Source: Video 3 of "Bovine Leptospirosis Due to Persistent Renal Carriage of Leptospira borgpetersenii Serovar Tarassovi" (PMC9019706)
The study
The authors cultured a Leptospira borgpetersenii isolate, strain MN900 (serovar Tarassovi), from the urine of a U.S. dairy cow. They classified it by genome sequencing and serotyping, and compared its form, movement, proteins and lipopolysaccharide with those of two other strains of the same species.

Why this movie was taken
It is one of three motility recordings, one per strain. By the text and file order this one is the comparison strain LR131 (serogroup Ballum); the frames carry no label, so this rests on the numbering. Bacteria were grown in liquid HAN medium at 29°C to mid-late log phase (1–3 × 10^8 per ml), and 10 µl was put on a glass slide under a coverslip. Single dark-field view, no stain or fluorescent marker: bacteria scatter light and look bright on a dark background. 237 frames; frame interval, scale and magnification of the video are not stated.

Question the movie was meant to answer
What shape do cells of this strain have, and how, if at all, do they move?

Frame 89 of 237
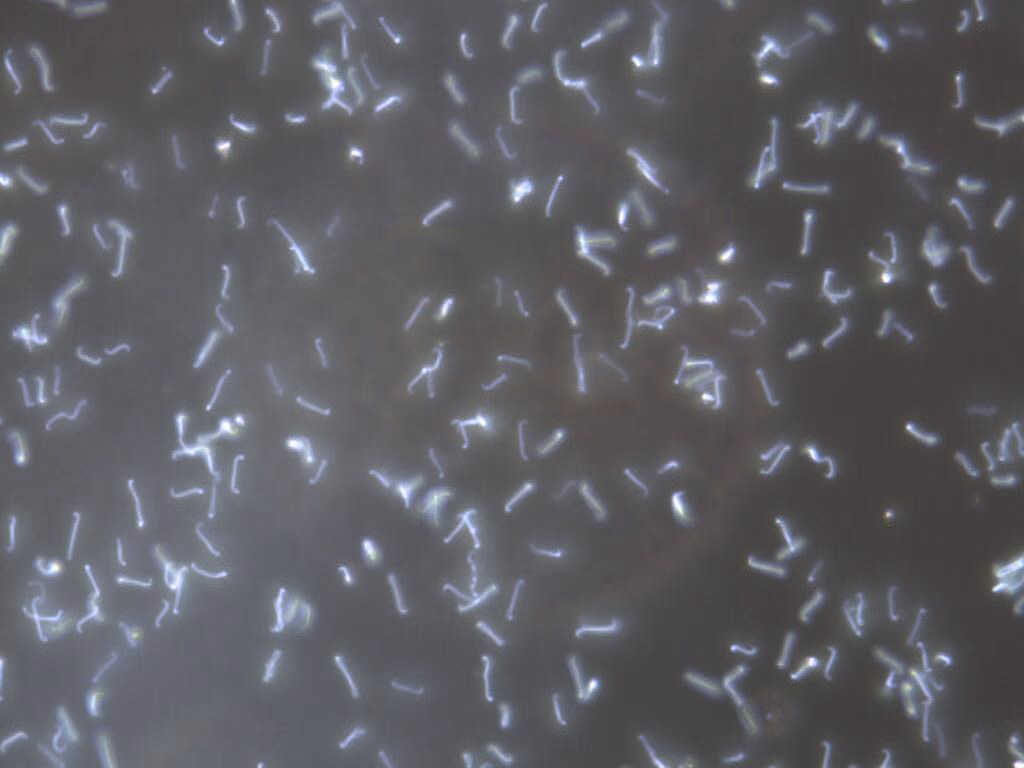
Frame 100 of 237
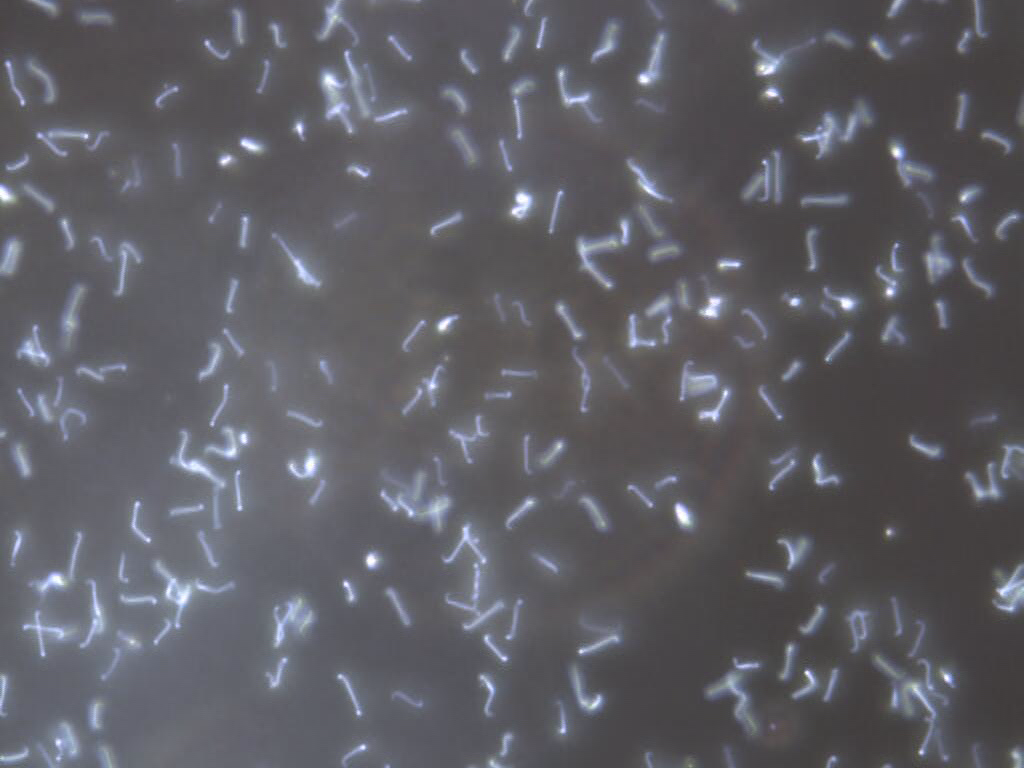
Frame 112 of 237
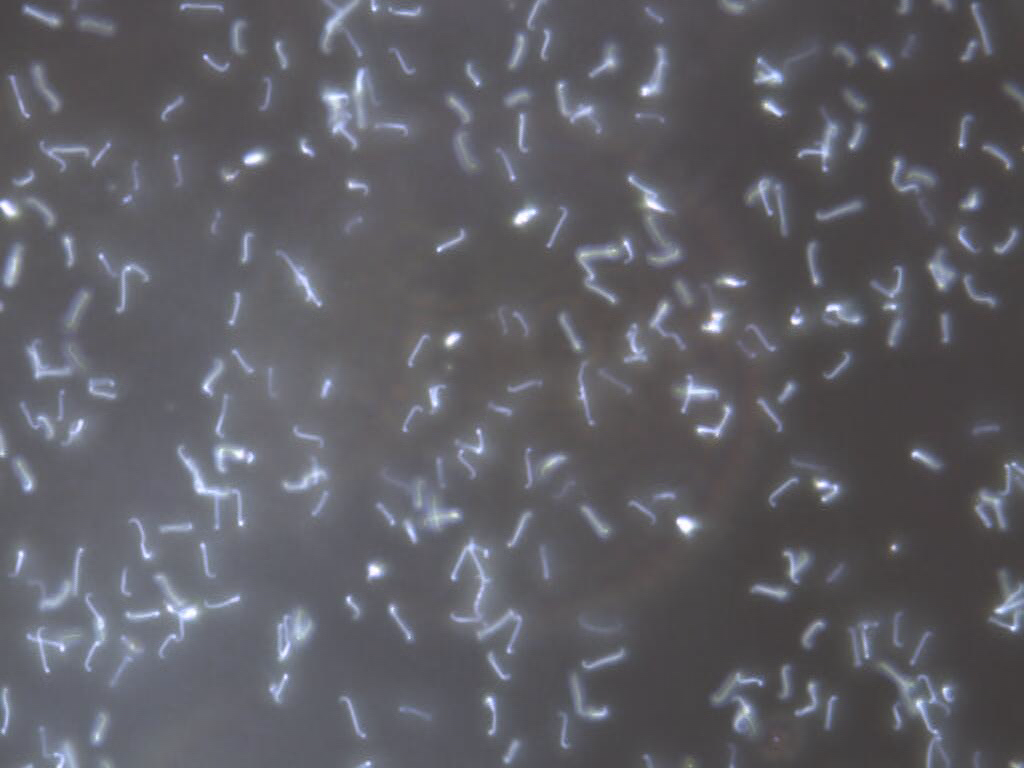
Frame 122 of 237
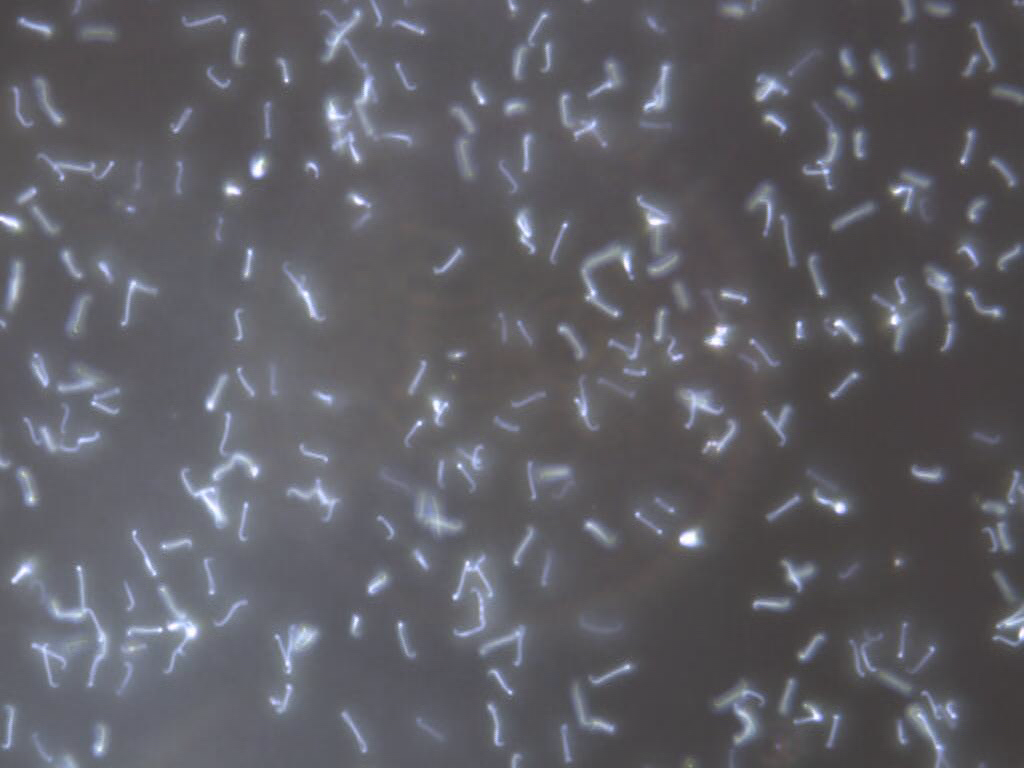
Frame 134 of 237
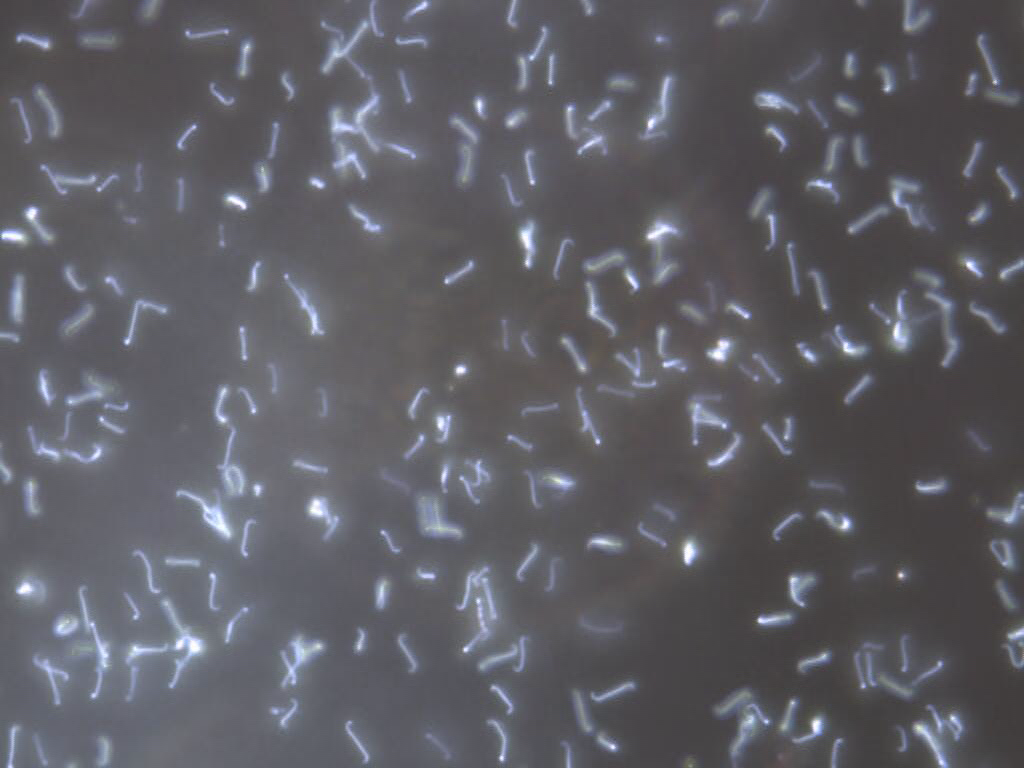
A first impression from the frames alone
A swimmer stops when it comes abreast of a parallel cell, and the two then stay side by side. Over about 60 frames the upright swimmer steadily closes the lengthwise gap to a straight neighbour. The gap then becomes almost constant once the two lie side by side, at about frame 143. They remain nearly parallel, with similar lateral spacing, to the last frame. The notes record the stop but not the long pairing. A chance end of the run beside a neighbour is the simplest explanation. Hydrodynamic coupling, entry into the same slow layer, or loss of thrust near the neighbour are guesses. The visible gap argues against direct side-by-side adhesion.

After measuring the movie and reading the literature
A swimming Leptospira stops beside another, probably by chance
One corkscrew bacterium swam towards another cell and stopped abruptly beside it, but it had already passed a closer neighbour without stopping, and stops in general were no nearer to neighbours than the swimming that preceded them; its front end changed shape as it stopped, as in the known switch from swimming to spinning in place.

Three limits come first. This is one pair and one event. The shape-switch explanation did not repeat in the second strain. Depth cannot be measured, so three-dimensional encounters are untested.

The event is real. With field drift and apparent dropped frames removed, the upright cell swims at 1.1-1.9 px/frame towards a nearly motionless neighbour, and the lengthwise gap falls from 105 px at frame 81 to 11 px at frame 143. Its speed then drops from 1.44 to 0.28 px/frame, with a fitted break at frame 144. Identity holds.

The long pairing is described too neatly. The cells stopped about 0.3 body length out of register. The gap crept to near zero, then reopened to 21 px, and the angle grew from 7 to 20-25 degrees. Only the lateral spacing, 23-31 px, stayed similar.

The neighbour is probably irrelevant. Around frames 99-105 the swimmer passed another nearly parallel cell at 10-14 px without stopping. In 93 stops in this movie, nearest neighbours were at 42.0 px against 41.4 px along the same runs; in 40 stops of strain TC129, 45.2 against 45.9. A planted 30% effect would have been found about 80% of the time by distance, but the abreast measures had little power. Remaining close needs no coupling: 12 of 26 chance pairs did so for 90 frames.

A plausible internal cause is visible. The leading end is diffuse during most of the late run and becomes bright and hooked at frames 143-146, while the trailing end is hooked throughout. Because I chose that measure after seeing this cell, I tested other stops. In this movie the leading tip brightened in 45 of 64 and the trailing tip in 20 of 64. Yet ongoing runs showed a weaker shift the same way (31 of 53), the difference from stops was not significant (p = 0.10), starts did not mirror it in the leading tip (37 of 70 up), and TC129 was null (8 of 16). The association is therefore seen clearly in one cell, suggestive in this movie and not general. Causation is untested, and the spiral form is inferred from blur.

Published work says Leptospira with a spiral front and hooked rear swim, while hook-hook cells rotate in place. The source paper reports only relative motility and missing hooks in MN900.

I conclude that a run ended near a neighbour by chance (about 85%), probably through this known switch (about 70%). The first reader's simplest explanation stands; the coupling guesses gain no support. End-resolved three-dimensional tracking of many encounters would settle a rare effect.

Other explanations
1. Neighbour triggers the stop (flow or contact): about 6%. For: stop within 0.3 body length of abreast. Against: pass at 10-14 px and no proximity excess in 93 LR131 or 40 TC129 stops. Power for a planted 30% effect was 79-85% on nearest distance but 0-23% on the abreast measures, and touching cells merge, so a rare or narrow effect is not excluded.
2. Entry into the same slow fluid layer: about 6%. For: after the stop both move with the bulk drift. Against: the run speed exceeds the 90th percentile of windows (0.86), slow cells of similar focus lie around it, focus stays similar. Depth cannot be measured here.
3. Adhesion or tether: about 1%. Visible 23-31 px spacing, changing gap, independent turning.
4. Artefact (drift, swapped identity, dropped frames): about 2%.

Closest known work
PMC8837006 (review; passages opened), nearest: spiral-hook Leptospira swim, hook-hook and spiral-spiral cells rotate without net migration, and cells switch modes. Same: swim-to-stop with end form. Differs: L. interrogans; no neighbour.
PMC5953323 (passages opened): symmetric-ended cells flex in place; spiral-front, hook-rear cells advance. Differs: L. biflexa mutant.
PMC7434897 (passages opened): one end entering gel raises reversals; no reversals in liquid. Differs: trigger is gel, not a cell.
Searches in checks found no paper on Leptospira stopping beside neighbours; this is weak evidence of absence. Left as new: nothing beyond one more example, in L. borgpetersenii, of a known kind of stop.

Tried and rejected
A check (rod tracker) gave no output; rewritten in a check. A check failed on syntax; redone in a check. Mean lateral offset of the ends showed no change, possibly because a rotating hook averages out; I then chose tip brightness after seeing the images, so its p value in this one cell is post hoc. A check applied that idea to other stops: a partial result in this movie, null in TC129. Checks were incomplete for the other movies; rerun in checks. Abreast counts were lower at stops than in runs (19% against 28% here, 12% against 20% in TC129); I do not read this as avoidance because abreast cells merge into one blob and break tracks. The 26 chance pairs are few.

